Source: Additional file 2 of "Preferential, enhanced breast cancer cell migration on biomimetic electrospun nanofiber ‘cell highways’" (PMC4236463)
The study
The authors culture human breast cell lines (MCF-10A, MCF-7, MDA-MB-231) on electrospun polycaprolactone nanofiber sheets, either aligned or randomly oriented, with or without a gel releasing the chemokine CXCL12, and measure cell migration by time-lapse microscopy.

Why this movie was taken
It shows MDA-MB-231 breast cancer cells on randomly oriented nanofiber. Cells were stained with the live-cell dye CellTracker Green CMFDA (green); the fibers are not labelled. The caption mentions no CXCL12, so this is probably a condition without a gradient, but this is not stated. Single panel. The coloured numbers, circles and lines are overlaid tracks of selected cells (the paper used the MTrackJ plugin for ImageJ, 25 randomly selected cells per video); these colours are not fluorescence. Cells adhered for 2 h before imaging; the methods give one image every 30 min for 24 h, which fits the 49 frames. No clock or scale bar is visible.

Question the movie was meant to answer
How do the cells behave on randomly oriented fibers over time, in shape, in path and in distance moved?

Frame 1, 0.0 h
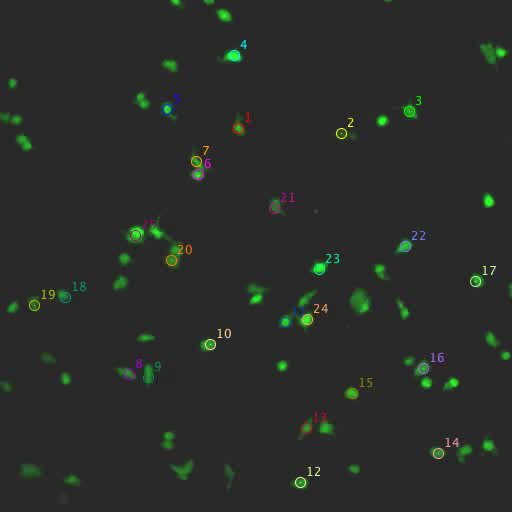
These are MDA-MB-231 cells, a mesenchymal-like, invasive breast cancer line, settling on a mat of randomly oriented polycaprolactone nanofibers. CMFDA enters living cells, where esterases activate it and thiol conjugates, largely with glutathione, trap it, so the signal shows each cell body but not actin, adhesions or the unlabelled fibers. In other work on fiber substrates, cells hold on through integrins bound to adsorbed matrix or serum proteins, push actin-driven protrusions along fibers, and pull the body forward by actomyosin contraction. Aligned fibers give such a cell one axis to follow; a random mat offers crossing paths, so the test is whether cells elongate, how often they turn, and how far they get.

About 2 h after seeding, the cells are attached but mostly at an early stage of spreading. Many, such as 15 and 17, are still compact and rounded, while others have begun to polarize: 22 and 13 taper into short extensions, and the untracked cell beside 24 is already elongated. These long axes point in different directions, as expected without a shared fiber axis. Most cells are single or in pairs and small groups, so they have open space to migrate individually. No displacement can be judged yet.

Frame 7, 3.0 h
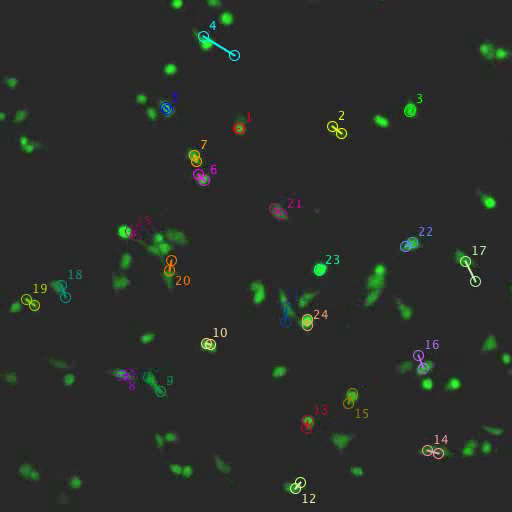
The population is moving from attachment into individual, unequal migration, with some cells making short bursts and others staying put. Cell 4 travels about two cell widths, nearly all within the first hour, then stalls. Cell 17 also moves off by 1.0 h, then elongates and pauses, while 23, 3 and 1 hardly leave their spots. Headings diverge: 9 and 20 go roughly opposite to 4 and 17, so there is no sign of a shared directional cue.

Shape is changing both ways. Compact cell 11 stretches into a spindle by about 2 h, probably as protrusions gain a hold along fibers, whereas 13 loses its taper and rounds up as its neighbour moves away. Cell 22 moves away from its earlier taper, which was therefore probably a trailing rear. Stalls may come from competing adhesions at fiber crossings, though the fibers are unseen. The track lines join sparse points, so their straightness does not show straight migration.

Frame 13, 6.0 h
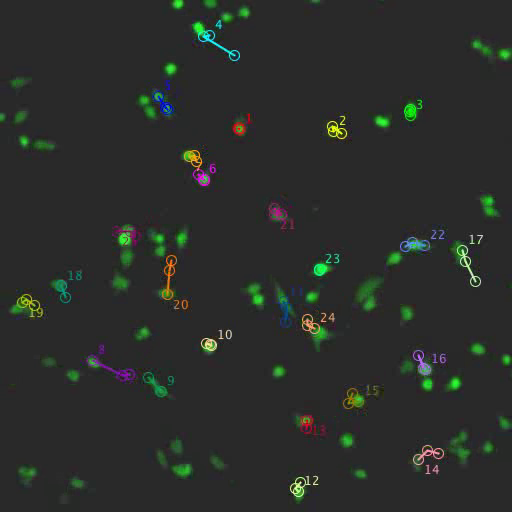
The population is loosening into separately moving cells, still without a common direction. One cell leaves the three-cell group below 22, drawn out as it goes, and cell 20 moves clear of its cluster while the cells behind it spread apart. Such easy separation fits a line whose E-cadherin is silenced by promoter methylation (PMC2907333).

Cell 8 makes the longest tracked move, nearly three cell widths by 5 h, travelling toward the side where it was already stretched, then compacting and pausing. Polarity probably set its path there. Cell 11 shows that shape alone is not enough: it stays spindle-shaped but barely advances, perhaps held equally at both ends. Cell 22 stretches a thin process almost to 17 at about 4.5 h and withdraws it by 5.5 h after advancing only a little, so a protrusion need not carry the body with it. Cell 24 spreads into several points by 6 h, as if gripping fibers in different directions. Cells 1, 10 and 23 remain almost in place.

Above 17, an untracked cell rounds up and becomes two adjacent bodies at about 4.5 h, and the round neighbour of 4 is replaced by two smaller bodies by 5 h. Both are probably divisions, though CMFDA does not show chromosomes.

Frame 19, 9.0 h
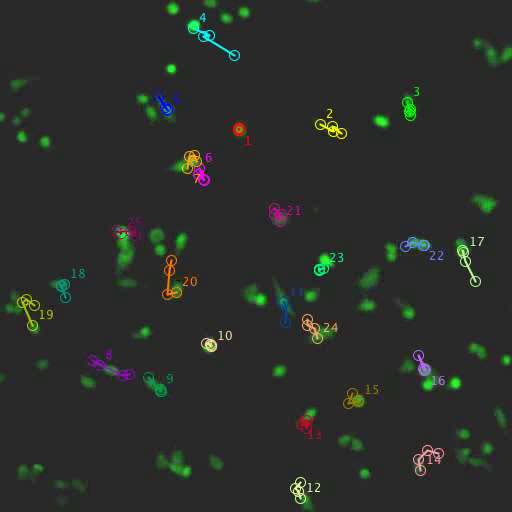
The cells are now mostly changing course rather than gaining distance, as expected where no single fiber axis dominates. Cell 8 turns back along the path it came by, stretched along that line, so its front and rear have probably swapped on the same fiber or bundle. Cell 20 instead steps sideways by less than a body width, and 14 also bends its path, perhaps onto crossing fibers. Cell 19 is the exception: it sends out a process by 7 h and its body follows about two widths by 7.5 h, leaving its neighbour behind.

Motility also switches on late: long-stationary 23 shifts off its marked spot, and 7 moves a short way and grows a tapered extension, so staying put was a pause for some cells. Cells 1 and 10 remain in place, and 11 stays a spindle without advancing, which supports the idea that it is held at both ends.

The spread former neighbour of 13 gives the clearest division so far: it draws into a bright round body by 6.5 h, is two bodies at 7 h, and these respread and separate. The cell beside 22 likewise appears as two small bodies by about 8.5 h. Proliferation therefore probably continues alongside migration, and new neighbours need not mean arrivals.

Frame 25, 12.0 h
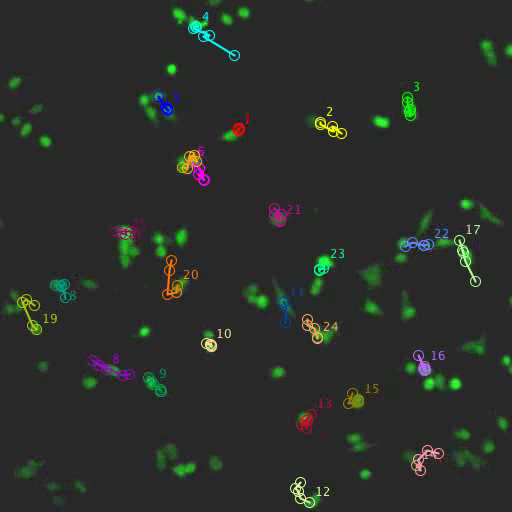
More cells are polarizing and breaking away, including some that had been immobile for hours. Cell 1 stays compact until about 10.5 h, then stretches and leaves its marked spot from 11 h, and 10 also edges off its markers. Holding still was therefore a reversible state, probably ended when one protrusion out-gripped the others.

The clearest change is around 22. A single body lay there until 9 h; from 9.5 h a second is drawn out and by 12 h it is a free spindle, while 22 itself stretches almost at right angles to it, toward 17. No other cell is seen arriving at that spot beforehand, so 22 may have divided beneath its track marks, although an overlapped cell slipping free is possible. The broad mass above 17, where the pair that formed at 4.5 h came back together, resolves into a compact body and a spindle: probably the daughters finally parting. The differing axes fit crossing fibers.

Cell 17 advances slightly, then slips back along its own path, adding motion without net distance. Cell 11 is still an immobile spindle, so elongation alone still does not predict travel.

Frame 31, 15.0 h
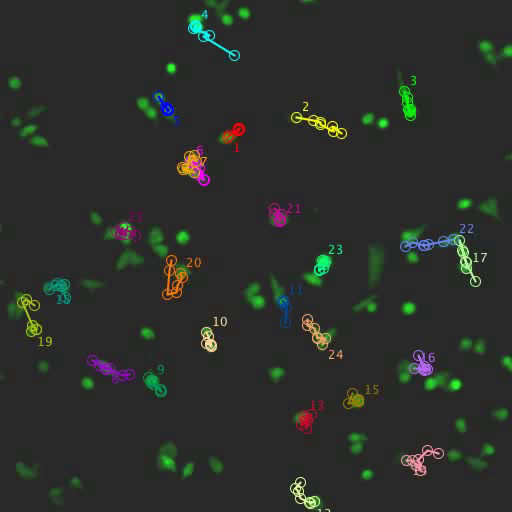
The cells keep remodelling and reversing, so movement still yields little net travel. Cell 20 now heads back alongside its outbound path, completing a U-turn, and 24 bends its course. Cell 22 shows the contrast: it travels on along its stretched axis to 17's former stopping place, so this time the body did follow its extension. The spindle that had come free beside 22's starting point slides back toward the cells there from about 13 h; that separation was temporary.

Between 23 and 22, a broad cell narrows into a long, thin strip by 13.5 h but stays there, probably gripping fibers along one axis. Conversely, its tapered neighbour withdraws its extension and is round by 14.5 h. Cell 3 sends out a long process from about 14 h, with only slight advance so far.

Below the strip, a cell rounds by 12.5 h, becomes two bodies by 13.5 h, and one then elongates: probably a division followed by respreading. The compact, slightly elongated body between 2 and 3 also parts into two by 13.5 h, but without rounding first, so two touching cells separating is as plausible as division.

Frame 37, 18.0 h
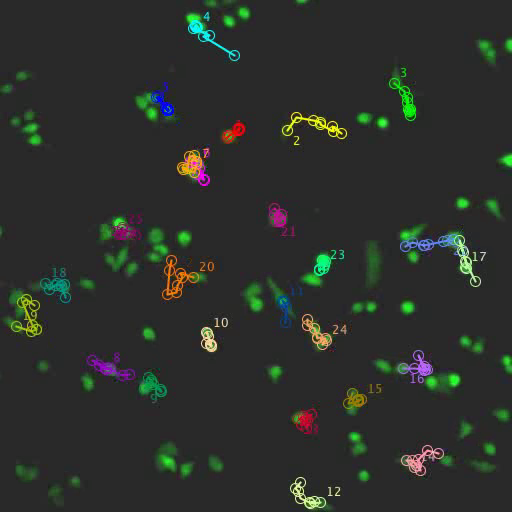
Protrusions are still being extended and withdrawn faster than most cells gain ground. Cell 3 is an exception: it has advanced toward the process it put out earlier, so that extension probably found a hold firm enough to pull on. Cell 16 also edges about one body width toward its neighbour. Cell 20 turns sideways again after its U-turn, and 22 stalls near 17's old stopping place.

Below the long strip, the elongated member of the presumed daughter pair shortens from about 16.5 h and is compact by 17.5 h, so its polarization did not last. The spindle beside 22 stretches away and then draws back, another short-lived separation. The strip itself holds its shape and place, while the broad cell mass below 25 opens into narrower bodies.

The bright, round cell above 5 is intact at 17 h and gone by 17.5 h, leaving a faint trace, while other cells stay bright: probably detachment, or lysis with loss of dye, rather than fading.

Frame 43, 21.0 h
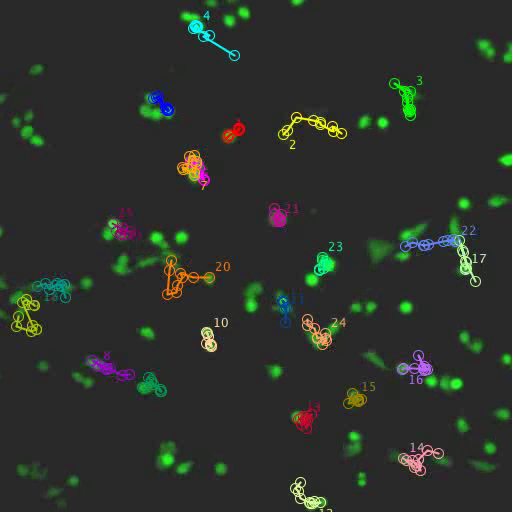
Long-held anchorages are now giving way, so cells that had kept a stretched shape for hours shorten, round up or reorient without travelling far. The strip-like cell between 23 and 22 holds until about 19.5 h, then its lower end draws in and the body becomes a broad triangle by 21 h. Losing the rear hold probably lets actomyosin tension pull it toward the end still attached. Cell 11, long a static spindle, also shortens from about 19.5 h, consistent with one of its two holds failing. The spread cell above 17 becomes compact by 18.5 h, and the flattened neighbour of 23 rounds up at 20 h.

Other cells are polarizing anew: the cell beside 16 stretches into a thin spindle with a tail toward 16, 24 extends a process sideways, and 22 elongates nearly perpendicular to its earlier path, perhaps along a crossing fiber. Cell 3's advance does not last; it backs off sideways by 19 h, while 20 continues on its latest heading.

Between 12 and 14, a small compact cell pinches into two smaller bodies from about 20 h, which could be division or fragmentation.

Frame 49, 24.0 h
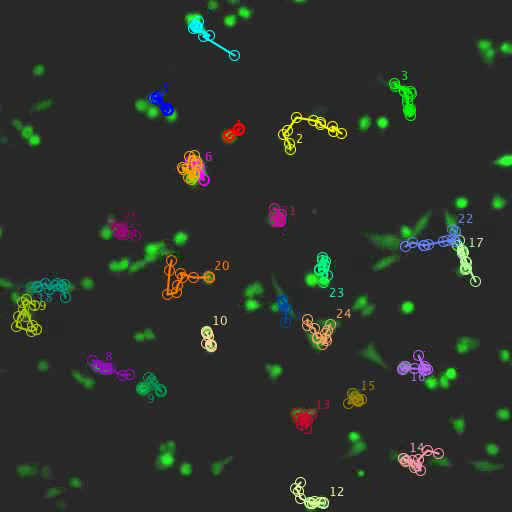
The cells end the day still repolarizing, with little net travel. The former strip rounds from its triangular shape by about 22.5 h, then redraws into a spindle along a new axis by 24 h, so its lost anchorage led to reorientation rather than escape. A compact neighbour near 22 stretches and slides toward it, leaving spindles that point several ways, probably along different fibers. Between 25 and 20, by contrast, several cells line up end to end along one axis, perhaps sharing a local fiber or bundle. The cell beside 16 widens opposite its thin tail, as if a broad front is pulling against a held rear.

Cell 3 returns to the spot it had backed away from, 24 follows its sideways process, 2 bends onward, 22 shifts off its turning point, and 20 stalls. Cell 23 moves against its rounded neighbour. A thin process reappears at 11, so its shortening may have been temporary.

The two small bodies between 12 and 14 are unequal, and only the smaller remains by 23.5 h, which favours fragmentation of a dying cell over division.

Over 24 h, varied shapes, turns and pauses produced short, uncoordinated displacements. In the study's aligned-fiber movie the elongated bodies share one axis; here they do not, so fiber layout probably sets the axes, though these are single fields.

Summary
MDA-MB-231 cells grip a random nanofiber mat and migrate singly. In other work, integrin adhesions, actin protrusion and actomyosin contraction drive such movement; CMFDA shows only the cell bodies. At 0 h most cells were compact, with a few already polarized. By 6 h cells 4, 8, 17 and 20 had moved two to three body widths in different directions, and 11 had become a spindle. From 6 to 12 h cell 8 retraced its path, 19 made one two-width move and long-stationary cells such as 1 began to move. From 12 to 18 h touching cells parted and rejoined, 20 made a U-turn, and one broad cell narrowed into a static strip. From 18 to 24 h several stretched cells let go and shortened, the strip re-formed as a spindle on a new axis, and 22 and 24 reoriented. Opposing grips on crossing fibers probably explain the stalls and turns. About five cells became two, most after rounding up, probably dividing (clearest beside 13 at 7 h), one bright cell vanished by 17.5 h, and another probably fragmented.

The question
The movie answers this largely. Shape is mixed and reversible: many cells stay compact, while others become spindles, triangles or multi-pointed bodies. The elongated bodies have no common axis: at 24 h their orientational order (0 for none, 1 for perfect) is 0.27 in 14 measurable bodies, within chance. Paths often bend or reverse: 8 doubles back by 12 h, 20 has a folded track by 18 h, and 2 curves by 24 h. The headings of 24 tracks show no significant shared direction. Net distance is short: median about 1.6 compact-cell widths, at most about four (2, 4 and 22); 13, 15 and 21 end near their starts. In the same study's aligned-fiber movie the order is 0.73, yet a similar share of bodies is elongated (about 48% against 41% here). Fiber layout therefore seems to set the direction of elongation more than its frequency; other work also finds that aligned electrospun fibers align this line (PMC11699613). These are single, unmatched fields, track marks hide some cells, and without a scale bar absolute speeds cannot be given.

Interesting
1. Cell 11 stays a spindle from about 2 to 19.5 h yet hardly travels. Both ends may be anchored, so elongation is a poor proxy for migration. The uncoupling is clear; the cause is a guess. Image paxillin with labelled fibers, then laser-cut one end: recoil and travel toward the other end would support it.

2. Cells 1 and 23 hold still for hours, then move, without visibly dividing. Pausing may be a reversible state ended by chance protrusions, or slow adaptation to the mat. I am confident of the switch, not its trigger. Track more cells for longer, with actin and cell-cycle reporters.

3. At 24 h spindles gather around 22, and a file of cells shares one axis between 25 and 20, while cells around 1, 5, 6 and 21 stay compact. Local fiber direction, density or tension may set shape, though cell-to-cell variation could too. Confidence is low to moderate. Map labelled fibers and local stiffness against shape, and reseed the same mat.

